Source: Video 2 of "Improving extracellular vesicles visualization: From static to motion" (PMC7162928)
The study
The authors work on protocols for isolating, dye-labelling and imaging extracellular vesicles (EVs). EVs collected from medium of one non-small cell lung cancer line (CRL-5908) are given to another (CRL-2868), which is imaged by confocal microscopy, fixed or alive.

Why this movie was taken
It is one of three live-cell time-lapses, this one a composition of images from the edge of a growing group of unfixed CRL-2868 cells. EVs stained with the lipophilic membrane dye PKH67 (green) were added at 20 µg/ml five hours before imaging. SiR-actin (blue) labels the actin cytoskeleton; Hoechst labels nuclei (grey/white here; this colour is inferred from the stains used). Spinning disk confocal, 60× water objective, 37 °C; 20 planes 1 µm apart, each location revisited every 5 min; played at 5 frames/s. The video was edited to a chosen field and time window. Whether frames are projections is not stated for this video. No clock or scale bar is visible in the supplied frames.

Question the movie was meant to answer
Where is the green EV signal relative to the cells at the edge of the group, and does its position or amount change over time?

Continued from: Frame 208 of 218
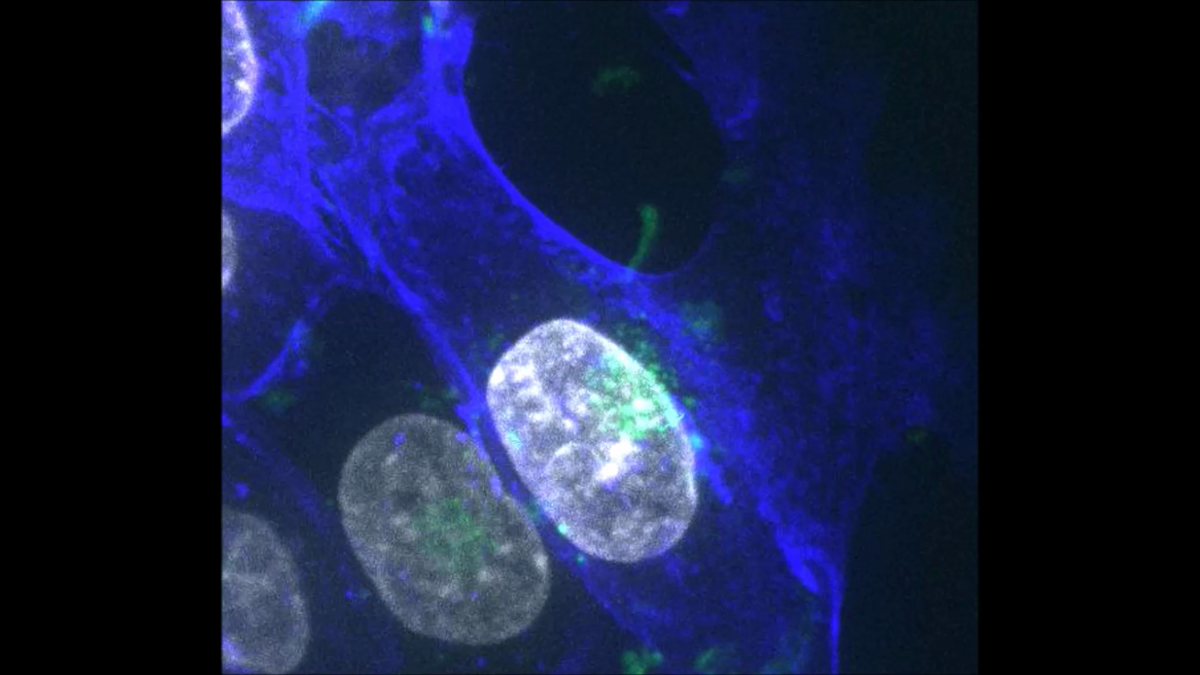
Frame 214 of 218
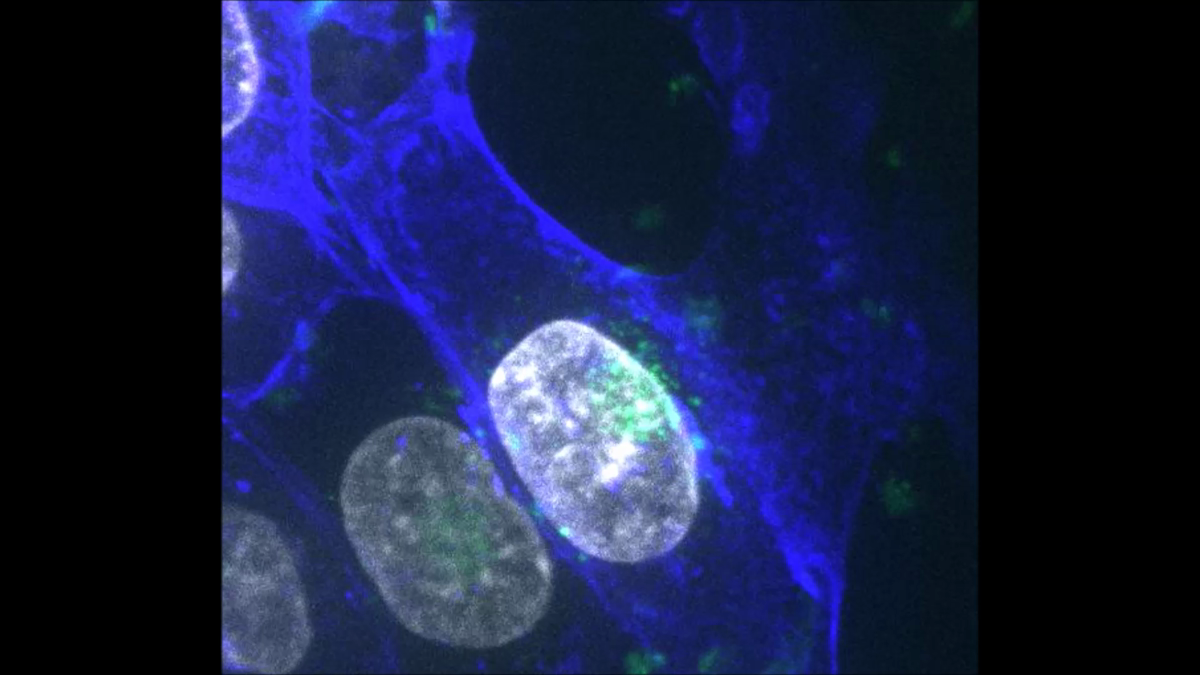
The outer lamella remodels while the edge cell keeps its PKH67 pool beside the nucleus. SiR-actin gathers into a small ring and loop along the far side of the signal-poor gap, and speckled actin reaches farther into the outer space. This probably reflects ruffling and protrusion. The ring might be a macropinocytic cup, but no PKH67 is seen entering it. Along the interior seam, the strands and the arched rim below them sharpen slightly, so a small focus change may contribute.

The edge cell's pool and the puncta between nucleus and cable hardly change in amount, and the neighbour's faint cluster also stays about the same; neither cell shows clear net uptake.

The PKH67-bearing strand shortens to a streak at its base, with a separate faint spot in the gap. It took similar short forms before and extended again, so tilting out of the imaged plane is more likely than detachment. New clumps appear over and beyond the lamella, probably drifting debris. The nuclei barely move, and everything changes in one step, as a single new acquisition would.

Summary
These lung cancer cells begin the clip (five hours after EV addition, if uncut) with PKH67 already in perinuclear puncta, probably late endosomes or lysosomes; in glia, dye-labelled EVs reach such compartments (PMC10313565). From frames 1 to 58, the edge cell's main cluster shifts against the nuclear flank facing the actin cable while scattered puncta keep rearranging. From 58 to 85, about half of the scattered puncta disappear without the pool gaining. The pool then follows the nucleus, dimming until about frame 144 and staying level afterwards.

Actin changes more. Separate bundles form a smooth cable by frame 85, probably under myosin tension. The upper end fills into a dense sheet by frame 144 while the margin bows inward, then opens into a framed, actin-poor area by frame 214. A faint lamella of uncertain ownership outlines a gap beyond the cable from about frame 85 and is clear by frame 181.

The clip holds 37 distinct images, each shown for about six frames. At 5 minutes each, it would span about three hours if no time point was dropped.

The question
The movie answers partly. Location is fairly clear: most PKH67 in the edge cell lies beside or over its nucleus, with less in the neighbour and some hazy clumps at or outside the border (frames 1, 85, 144, 214). Overlap does not show entry into the nucleus. Position changes early, as the cluster shifts to one flank and the neighbour's puncta move over its nucleus (frames 1–58), then stays stable relative to the nucleus (frames 85–214), apart from local rearrangement and drifting clumps.

Amount shows no net rise. The edge pool falls by roughly 60%, nearly all before frame 144, but a non-punctate clump below it also loses about half by frame 117. Bleaching or focus could therefore explain much of the loss, and bright Hoechst under the pool hides some label. Degradation is not shown. Uptake largely preceded the clip, and such dyes can reach cells without EVs (PMC5699187).

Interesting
1. The edge cell keeps its PKH67 pool on the cable-facing flank while nucleus and actin move (frames 85–214). This could mean the centrosome and lysosomes are polarised toward the free edge. Confidence: high for the position, low for the cause. Test: label centrosomes and LAMP1 in many edge and interior cells, then inhibit dynein.

2. Hoechst brightens by about 80–90% in both the edge and neighbouring nuclei, and their texture becomes coarser (frames 1–214). Another edge cell in Video 1 brightens too. Neither nucleus clearly shrinks while it can be outlined reliably, so continuing dye uptake is at least as likely as chromatin condensation from light or dye stress; focus may contribute. Confidence: high for the brightening, low for the cause. Test: full z-stacks with labelled histone, using no-EV, low-light and no-Hoechst controls.

3. A PKH67-bearing strand bends and swings from the border, repeatedly shortening and extending from nearly the same base (frames 58–214). It could be a membrane tether, retraction fibre, cilium-like projection or dye aggregate. Confidence: high for tethering from frame 85, low for identity. Test: second membrane and cilium markers, protein-tagged EVs, a dye-only control and faster z-stacks.

